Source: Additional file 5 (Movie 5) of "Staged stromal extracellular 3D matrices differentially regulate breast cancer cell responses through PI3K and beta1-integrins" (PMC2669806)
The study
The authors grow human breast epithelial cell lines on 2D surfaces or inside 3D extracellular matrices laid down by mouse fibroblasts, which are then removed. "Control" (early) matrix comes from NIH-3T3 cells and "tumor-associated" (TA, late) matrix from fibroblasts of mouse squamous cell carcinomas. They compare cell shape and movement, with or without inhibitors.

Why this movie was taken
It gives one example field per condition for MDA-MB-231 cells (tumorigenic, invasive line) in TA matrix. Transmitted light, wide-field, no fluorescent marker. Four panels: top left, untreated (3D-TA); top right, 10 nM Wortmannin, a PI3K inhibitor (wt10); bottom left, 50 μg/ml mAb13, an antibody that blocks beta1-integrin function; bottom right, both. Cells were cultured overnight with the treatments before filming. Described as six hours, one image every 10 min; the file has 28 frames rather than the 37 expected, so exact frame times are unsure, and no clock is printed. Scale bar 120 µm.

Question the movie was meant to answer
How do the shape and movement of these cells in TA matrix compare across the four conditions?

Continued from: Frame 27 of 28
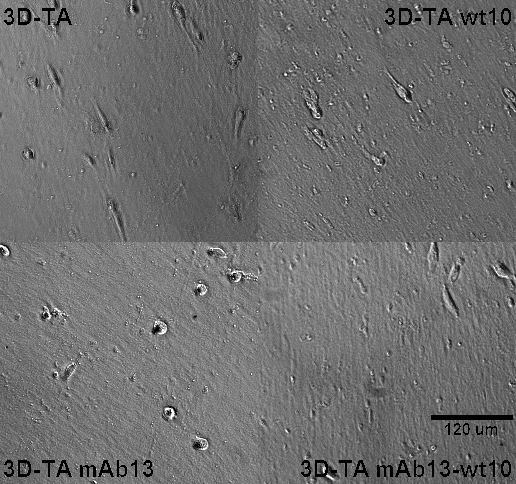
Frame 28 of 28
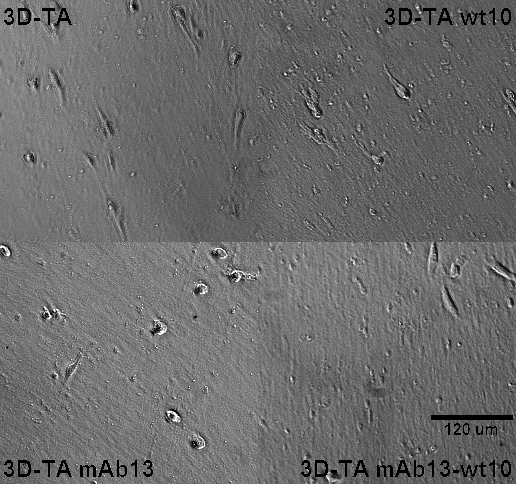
Re-spreading is prominent in this last interval wherever a drug was given. With PI3K inhibited, the overlapped pair and its ragged neighbour put out or thicken slender processes along the fibers, one tip advancing about 15 µm, while the upper right cell creeps about 5 µm with both ends coordinated.

With beta1-integrin blocked, the left-hand spindle lengthens from about 35 to 55 µm, still across the striations, while the top cell rounds. The isolated round cell becomes lemon-shaped without dividing, so recoil now looks somewhat likelier than mitotic arrest.

Under both inhibitors, the far-right cell lengthens into a smooth oblique spindle, but its neighbour rounds up. Untreated spindles hold and barely move, and the compact right-hand cell becomes rounder.

Overall, beta1-integrin probably stabilizes spread, fiber-aligned shape more than it permits protrusion or travel: the most mobile mAb13 and double-treated cells each ended more than 200 µm from where they were first seen, further than any untreated cell followed here (about 150 µm). This wortmannin dose also spares much of the crawling. These single fields cannot rank speeds or show whether the inhibitors act together.

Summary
MDA-MB-231 cells move in this matrix by protruding, gripping aligned fibers and contracting to free the rear. The drugs had acted overnight, so the movie shows adapted cells. Every third step (frames 1–2, 4–5, 7–8 and so on) is nearly twice as large in all panels, so nine images were probably dropped and the 28 frames span the full 6 h; times below assume this.

Untreated cells were mostly fiber-aligned spindles, with a few compact cells at the left edge and one that collapsed at frame 21. They moved either way and could reverse: the upper left cell went down until frame 5, up until about frame 18 and down again from frames 19–20 (about 4 h). PI3K-inhibited cells were partly compact at first, but most were spindles by frame 8 (about 1.7 h), and from frame 14 (about 3 h) several crawled persistently with coordinated rear release.

With beta1-integrin blocked, cells cycled between brief spreading and rounding, probably because contraction overcame weak adhesions. For some, these cycles were crawling steps: the right-hand cell advanced about 220 µm, nearly all by frame 20. With both inhibitors, one cell held a spindle in place from about frame 13, while another travelled about 210 µm through compact, ragged and brief spindle forms. Protrusion and travel therefore persisted in every condition.

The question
The movie answers this partly. The shape difference is fairly clear: untreated and most wortmannin-treated cells are fiber-aligned spindles (frames 8, 13, 20), whereas mAb13-treated cells are mostly round or irregular, with short-lived spindles (frames 5–10, 20, 28). Double-treated cells are mixed and become more elongated late (frame 28).

Movement is not separated by condition. Net travel of followed cells was about 30–155 µm untreated, 55–175 µm with wortmannin, 10–220 µm with mAb13 and 10–210 µm with both. Blocking beta1-integrin therefore did not stop displacement, but it varied widely, with some cells almost stationary. Few cells, one field each and no drug-activity readout prevent ranking speeds or judging whether the inhibitors interact.

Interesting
1. Shape and travel came apart. The two farthest-moving cells were beta1-blocked, one with and one without wortmannin, at roughly 35 µm/h net against about 25 µm/h for the fastest untreated cell followed. Weaker adhesion may free the rear more easily, with alpha-v integrins (present on these cells, PMC3146943) supplying grip. Confidence is high for the travel and low for the cause and for any difference in speed. Test by tracking many fields and adding alpha-v blockade or Rho-kinase inhibition.

2. Some mAb13 spindles lay across the striations (frames 5, 8, 28), and the far-travelling mAb13 cell crossed them obliquely. In other work, aligned fibroblast matrix makes MDA-MB-231 migration more directional (PMC4766302); beta1-integrin may be needed to read that direction. Confidence is moderate for the orientation and low for the cause. Test by imaging labelled fibronectin and cells together. Wortmannin-treated cells kept to the fiber axis, moving both ways along it.

3. Two wortmannin-treated cells met end to end, then overlapped (frames 24–26) and stayed so to the end rather than visibly repelling or passing. They may lack contact inhibition or simply share a track. Confidence is low from one encounter. Test by scoring many collisions, with and without inhibitor, using membrane-labelled cells.

